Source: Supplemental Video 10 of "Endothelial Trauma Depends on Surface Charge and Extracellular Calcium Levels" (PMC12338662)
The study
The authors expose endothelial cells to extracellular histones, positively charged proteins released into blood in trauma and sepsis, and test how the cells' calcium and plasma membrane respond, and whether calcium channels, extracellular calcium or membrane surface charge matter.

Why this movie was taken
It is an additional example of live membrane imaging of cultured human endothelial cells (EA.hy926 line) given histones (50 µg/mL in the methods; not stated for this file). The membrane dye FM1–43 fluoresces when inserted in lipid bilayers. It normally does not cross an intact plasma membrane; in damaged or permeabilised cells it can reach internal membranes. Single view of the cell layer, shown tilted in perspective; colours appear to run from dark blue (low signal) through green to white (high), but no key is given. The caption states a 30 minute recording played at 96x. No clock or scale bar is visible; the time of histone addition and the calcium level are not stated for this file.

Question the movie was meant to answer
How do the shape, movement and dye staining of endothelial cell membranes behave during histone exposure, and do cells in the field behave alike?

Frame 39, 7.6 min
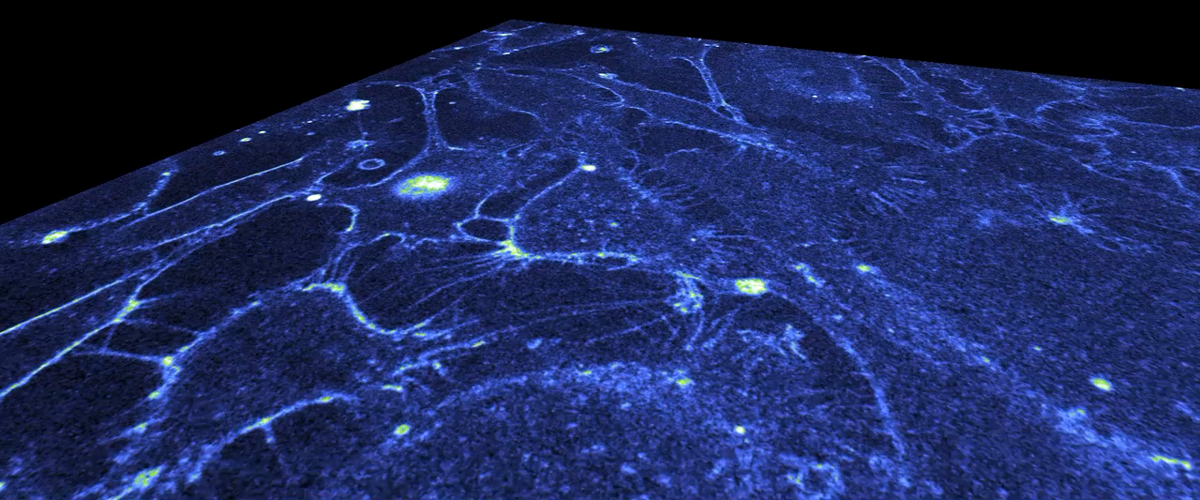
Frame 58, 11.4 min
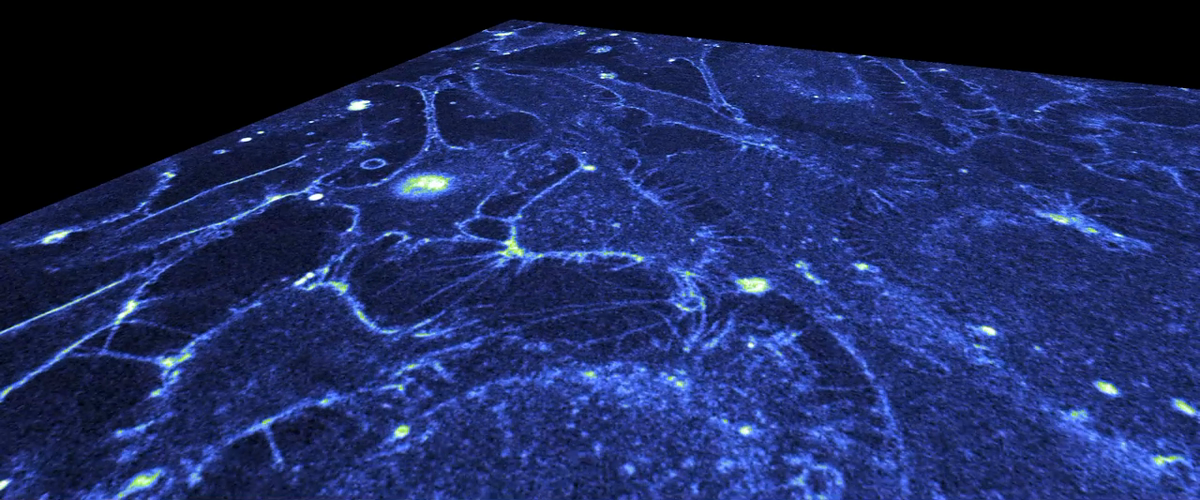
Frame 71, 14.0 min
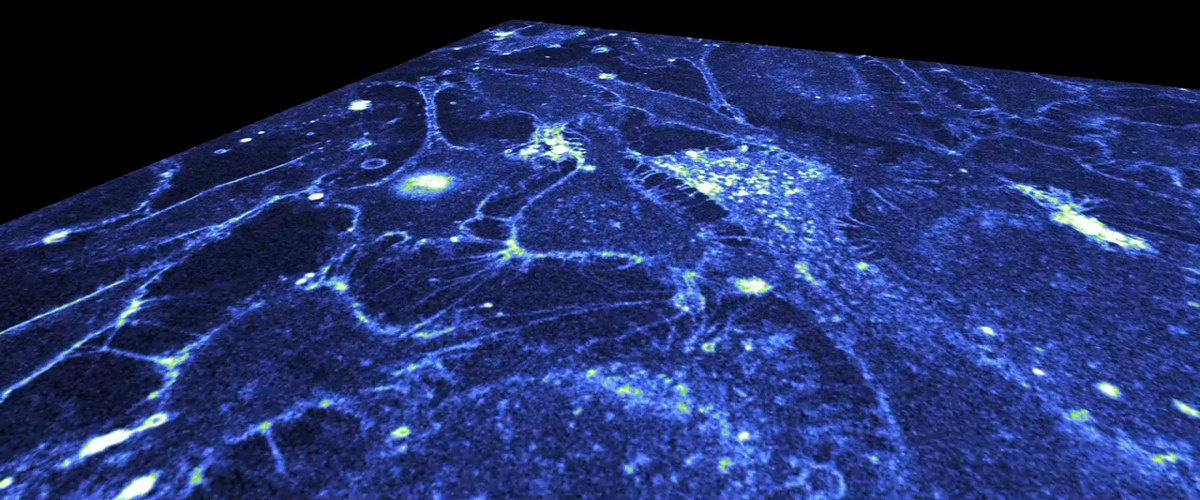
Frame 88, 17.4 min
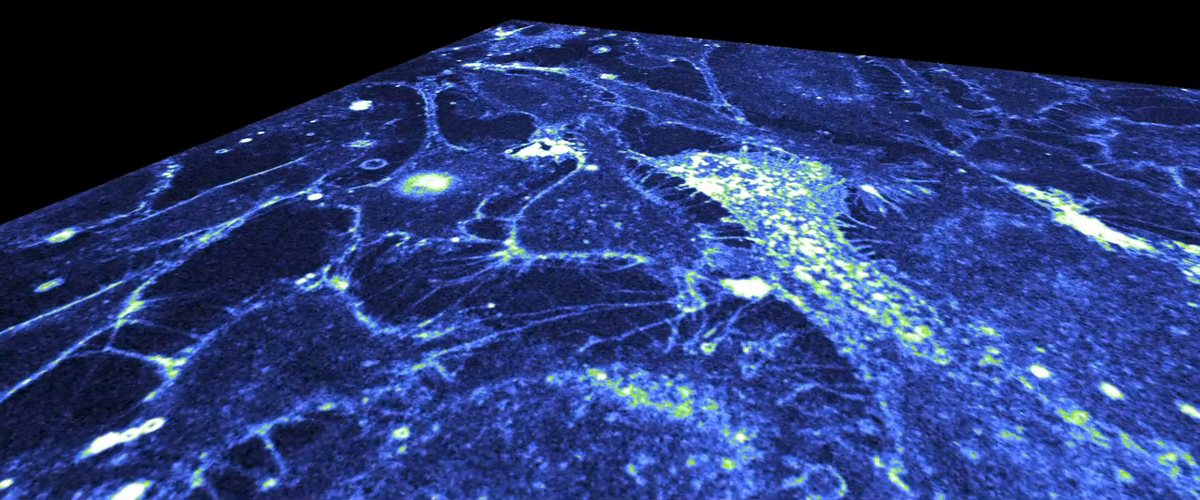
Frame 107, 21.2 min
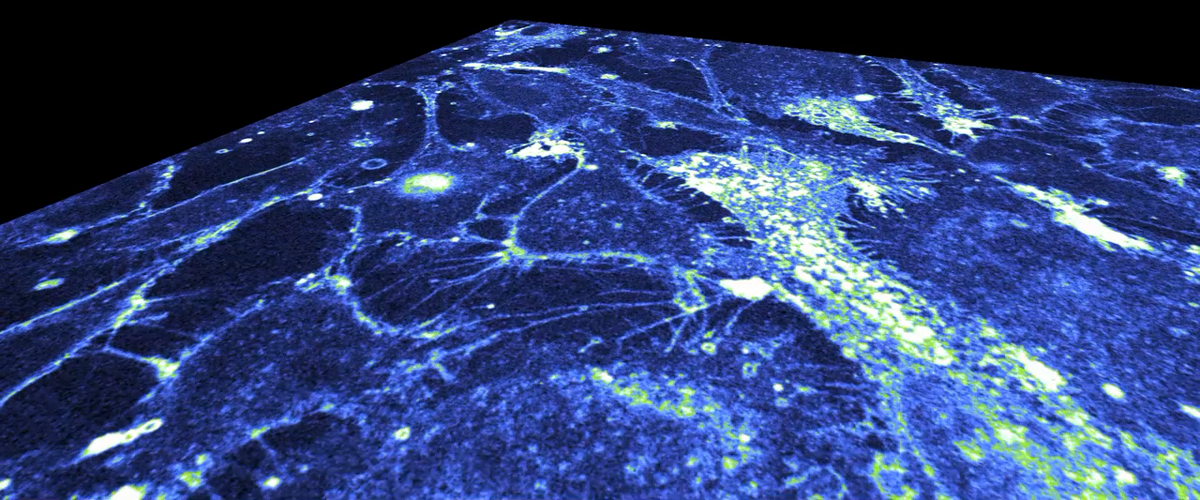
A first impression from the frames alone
One cell loads FM1-43 as a one-way intracellular front over about 4 minutes. Seen: dye appears at one small focus near 12.6 min, grains cross the body by 14.0 min and the front moves along the arm until about 16.8 min, with sharp stops at the side margins. Established: FM1-43 fluoresces in lipid and does not readily cross an intact bilayer. Inference: dye probably enters at one local site and spreads through connected internal membranes such as ER, slowed by binding. Permeabilisation of the whole surface should load all regions together. Alternatives are a slow wave of endocytosis, or an advancing zone of membrane damage or channel opening.

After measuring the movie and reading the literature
Membrane dye spreads through histone-treated cell from one end
In one histone-treated endothelial cell a membrane dye first appears at one end and spreads along the cell over several minutes, which the authors already describe as dye uptake that starts at a local spot and then fills the cell.

Histones make some endothelial cells take up FM1-43, a dye that glows in lipid. The question was whether one cell fills as a front travelling from a single point, and what that says about how the dye gets in.

First, what could not be shown. No ER marker, second dye or endocytosis block was used in this imaging, so the route of entry is untested. The front law came out differently by two methods, so it cannot decide either.

The front itself is real in this cell. It is dark until about 12.6 min; stain then appears at its fibre-lined end, covers the broad body by about 14 min and moves down the arm. Time to half of final brightness moves from frame 66 to 93 along the arm, while neighbours alongside show no such front. A test that needs no drawn path also finds onset rising with distance, rank correlation 0.89-0.93.

Of six loading regions in this one recording, three show ordered onset at both thresholds, one of them only weakly; three do not. So this is a feature of some loading regions.

Two parts of the first account need changing. Filling does not end at 16.8 min: the lower-right body brightens until about frame 110. Past about 110 µm, onset is nearly simultaneous with its own early spot.

I flattened the tilted view using Supplemental Video 4, which shows the same field with its corners, taking its width as 490 µm. On a drawn path, arrival time grew as distance to the power 2.1-2.3 over 110 µm, as diffusion would give. But the path-free test gave 0.8-0.9 for the same cell and 0.9-1.3 for a second cell, and fitted a linear front better. A synthetic linear front that dims and slows also read above 1. Diffusion, endocytic trafficking and a spreading zone of surface change all remain open. FM1-43 brightens at one pole when surface lipids are scrambled, and endocytosed FM dye can cross a cell.

Two other histone movies show local loading that widens, by eye only. Ionomycin brightens the field broadly. There is no vehicle-control movie.

The paper already says it: uptake originates in subcellular hot spots and spreads until the cytoplasm is full, and the Figure 4 legend agrees. What is left is front timing in one cell, with no settled law. I score it low.

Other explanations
1. Endocytic trafficking from a hot spot, the authors' reading (about 25%). For: granular stain and the source text. Against: about 75-110 µm fills in 3-4 min; not excluded.
2. An advancing zone of surface damage, channel opening or lipid scrambling (about 25%). For: FM1-43 also brightens where lipids are scrambled (PMC1624827); the Discussion says changes spread across the membrane surface; the path-free fits favour a linear front. Against: granular interior-looking stain; the hand-path fit over 110 µm.
3. Overlapping cells or several entry sites (about 5% for the first 75-110 µm; likely beyond it). Three of six other-tested regions lacking consistent order may reflect this.
4. Display, focus or drift artefact (under 2%). Neighbours are steady and drift is at most 0.5 px.

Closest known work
PMC12338662 (opened, the source) is the nearest: the same observation in words, on these movies. What is left as new is only the timing of the front, and its law is unsettled.
PMC1624827 (opened in passages): FM1-43 brightening starts at one pole of a Jurkat cell after nanosecond pulses and is even within a minute; same focal-to-global pattern, but surface membrane of small cells and read as lipid scrambling.
PMC6538584 (opened in passages): FM1-43 applied to one pole of a hair cell travels toward the other end, and FM4-64 reaches the ER, by endocytosis; direction imposed by local perfusion.
PMC7432481 (abstract only): FM1-43 accumulates after focal laser injury of muscle cells; injury site imposed.

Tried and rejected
Distance-squared scaling as evidence for diffusion: withdrawn as a conclusion after the path-free test. Local perspective from noise texture: abandoned, noise narrower than a pixel in the far field. Assumed camera horizons: exponents 1.6 to 4.5 depending on geometry and threshold. One front along 150 µm: fails for both laws (RMSE 0.43-0.72 min). Video 4 as a replicate: rejected, same recording; its caption speed (25x) differs from this file's (96x) although onset frames agree, so absolute times are uncertain. Ordered spread as a general feature of loading cells: rejected, 3 of 6 regions only.

